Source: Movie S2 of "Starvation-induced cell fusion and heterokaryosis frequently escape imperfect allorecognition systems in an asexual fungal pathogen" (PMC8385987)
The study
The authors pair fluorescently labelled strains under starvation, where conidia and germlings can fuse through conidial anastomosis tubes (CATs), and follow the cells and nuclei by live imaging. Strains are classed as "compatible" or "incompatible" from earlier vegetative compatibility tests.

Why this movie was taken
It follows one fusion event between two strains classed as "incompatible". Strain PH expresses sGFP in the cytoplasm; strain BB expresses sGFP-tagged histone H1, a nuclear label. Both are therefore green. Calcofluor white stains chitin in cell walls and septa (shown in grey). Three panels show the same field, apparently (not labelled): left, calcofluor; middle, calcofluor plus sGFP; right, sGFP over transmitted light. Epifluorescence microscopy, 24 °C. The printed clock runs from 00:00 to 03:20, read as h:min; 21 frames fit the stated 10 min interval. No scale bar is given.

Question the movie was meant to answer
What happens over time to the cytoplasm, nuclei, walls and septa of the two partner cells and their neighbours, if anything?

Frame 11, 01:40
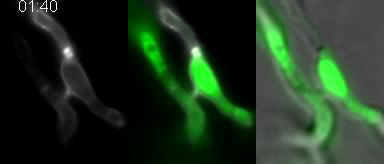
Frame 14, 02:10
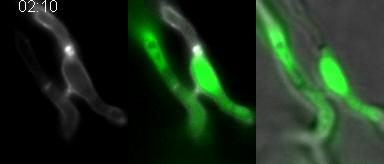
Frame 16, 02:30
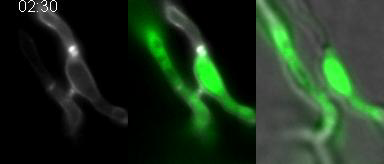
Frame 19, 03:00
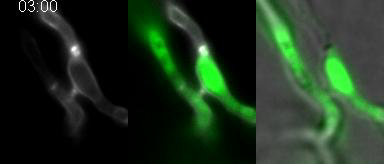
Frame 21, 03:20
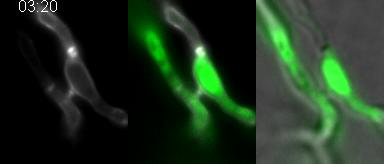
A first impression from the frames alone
The second partner contracts abruptly about 70 minutes after the first, and only partly. Frames: BB collapses by 01:10. The PH fusion compartment shared the same sGFP pool at 00:50 but keeps its width until 02:10, then narrows within one interval (02:20) and stays narrow to 03:20, with calcofluor rising across it. Knowledge: incompatibility death is usually ascribed to the mixed cytoplasm, so two mixed cells might be expected to react together. Inference: PH may have received a sub-threshold trigger before the pore closed, tolerate it better, or be hit later by something from the dead conidium, such as slow leakage through the junction. Both contractions are sudden after a lag, which suggests a threshold rather than gradual poisoning. Focus or tilt at the bend could add to the PH step, because the hypha leaves the focal plane there.

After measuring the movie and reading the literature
Fused fungal partners shrink one after the other
In one filmed fusion between mismatched fungal strains, one partner collapsed within about 20 minutes of mixing and the other narrowed slightly about 70 minutes later, after its cross-wall had begun to thicken; a supplementary figure of the same paper already shows this order once.

What could not be tested comes first: this is one event at 10-minute intervals, without z-stacks or a viability dye, and none of three other movies opened contains a comparable death. An independent check, PH width in sGFP after removing the calcofluor overlay, did not give a clear step.

By 00:50 PH's sGFP has entered the BB conidium, so the partners shared cytoplasm, yet they do not react together. BB goes first. Between 01:00 and 01:10 its conidium loses 20% and its germ tube 23% of outer width, calcofluor fills its interior and its septum brightens.

PH follows later and more weakly. Between 02:10 and 02:20 its calcofluor outline narrows by about 6-10% in the more reliable rows, its wall signal jumps, and overlay-corrected sGFP beside the septum rises from 91 to 116, about nine times the scatter of other intervals. The hypha beyond the bend is drawn inwards by 1.3-1.8 px. The BB upper hypha and the PH cell above the septum show no such change, so global focus or gain is excluded.

Local tilt is not. Distally sGFP spreads as if leaving focus, and total sGFP in the measured box rises 9% and later falls back, which simple shrinkage does not explain. Yet row-summed sGFP near the septum rises 14-18%, which defocus alone should not do. I put true volume loss at about 75%. Death of PH is untested.

The first reading needs two changes. PH was not idle: its septal calcofluor rises from about 40 at 01:20 to 75 at 02:30, and its sGFP footprint shrinks before the step. Hence 70 minutes is a lag to visible shrinkage, not to response. And one sampled step does not show a threshold. Dose, tolerance, cell type, pore closure and a signal from the dead cell remain open.

The source text gives septal thickening and 'gradual cell shrinkage' 10-120 minutes after fusion, without partner order in the passages read. But supplementary Fig. S1a, the same pairing, marks BB alone at 100 minutes and both cells at 200. Fig. S1b marks BB only; Fig. S1c, with PH and another strain, marks both at 20 minutes, so a lag is not general. Table S2 counts 12 deaths in 22 fusions of this pairing but gives no partner timing. Colletotrichum shows staggering between the fusion compartment and its neighbours, not between partners.

The sequence is therefore already on display in the source. What may be new is narrow: in this one event, septal thickening in the slower partner starts about an hour before it shrinks.

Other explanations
1. Tilt or refocus of PH. For: distal sGFP broadens, corrected width step unclear, hypha leaves the focal plane. Against: corrected row-summed sGFP, which defocus should conserve, rises 14-18% at y=104-108 (z 4.5-7.3) and the septum and neighbours are unchanged. About 15-20% as the whole cause; probably contributes distally.

2. sGFP entering PH from dead BB, or from material drawn into the box. For: box sGFP rises 9% at the step. Against: calcofluor narrowing is not explained. The BB conidium saturates, so its loss cannot be measured. About 5% as the whole cause; may contribute.

3. Non-lethal turgor loss in a living PH cell: not excluded, about 20% (a version of true volume loss).

4. Causes of the lag: early pore closure, tolerance, cell type, one-directional recognition, or a signal from the corpse. Not separable. Strain and cell type are confounded here. Fig. S1a (both apparently conidia) and S1b (BB marked, PH not) lean towards a strain difference, but they are selected examples.

5. Drift, splice, global focus, gain or bleaching: rejected by controls.

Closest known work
Nearest: PMC8385987 itself (opened), Fig. S1a: same strains, same order. Left over here: lag bracketed to 10 min, calcofluor, septum brightening in PH before the step.

PMC3271119 (opened passages), Colletotrichum: after incompatible fusion of mature hyphae, nuclear fluorescence begins to go at about 90 min in the fusion compartment and decreases in adjacent compartments after 210 min. Same: staggered death. Differs: neighbours, not the two partners; CAT fusions survived.

PMC10890737 (opened passages), Podospora het-B: genetically one-directional incompatibility. Differs: no partner timing found.

PMC5811552 and PMC8139932, opened passages: no partner timing of incompatibility death found.

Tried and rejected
Registration on the BB hypha alone left PH sideways drift; redone on the PH septum and the calcofluor step survived. Raw middle-panel green was first read as GFP; it contains the calcofluor overlay, so it was remeasured after subtraction: the neck brightening held, the width step did not clearly hold, box content was not conserved. Distal calcofluor narrowing rejected because sGFP defocuses there. BB integrated GFP unusable (saturated). Movie S1 thresholded blobs gave no reliable widths. Seven literature searches found no paper timing the two partners separately; the index is limited to titles and abstracts.

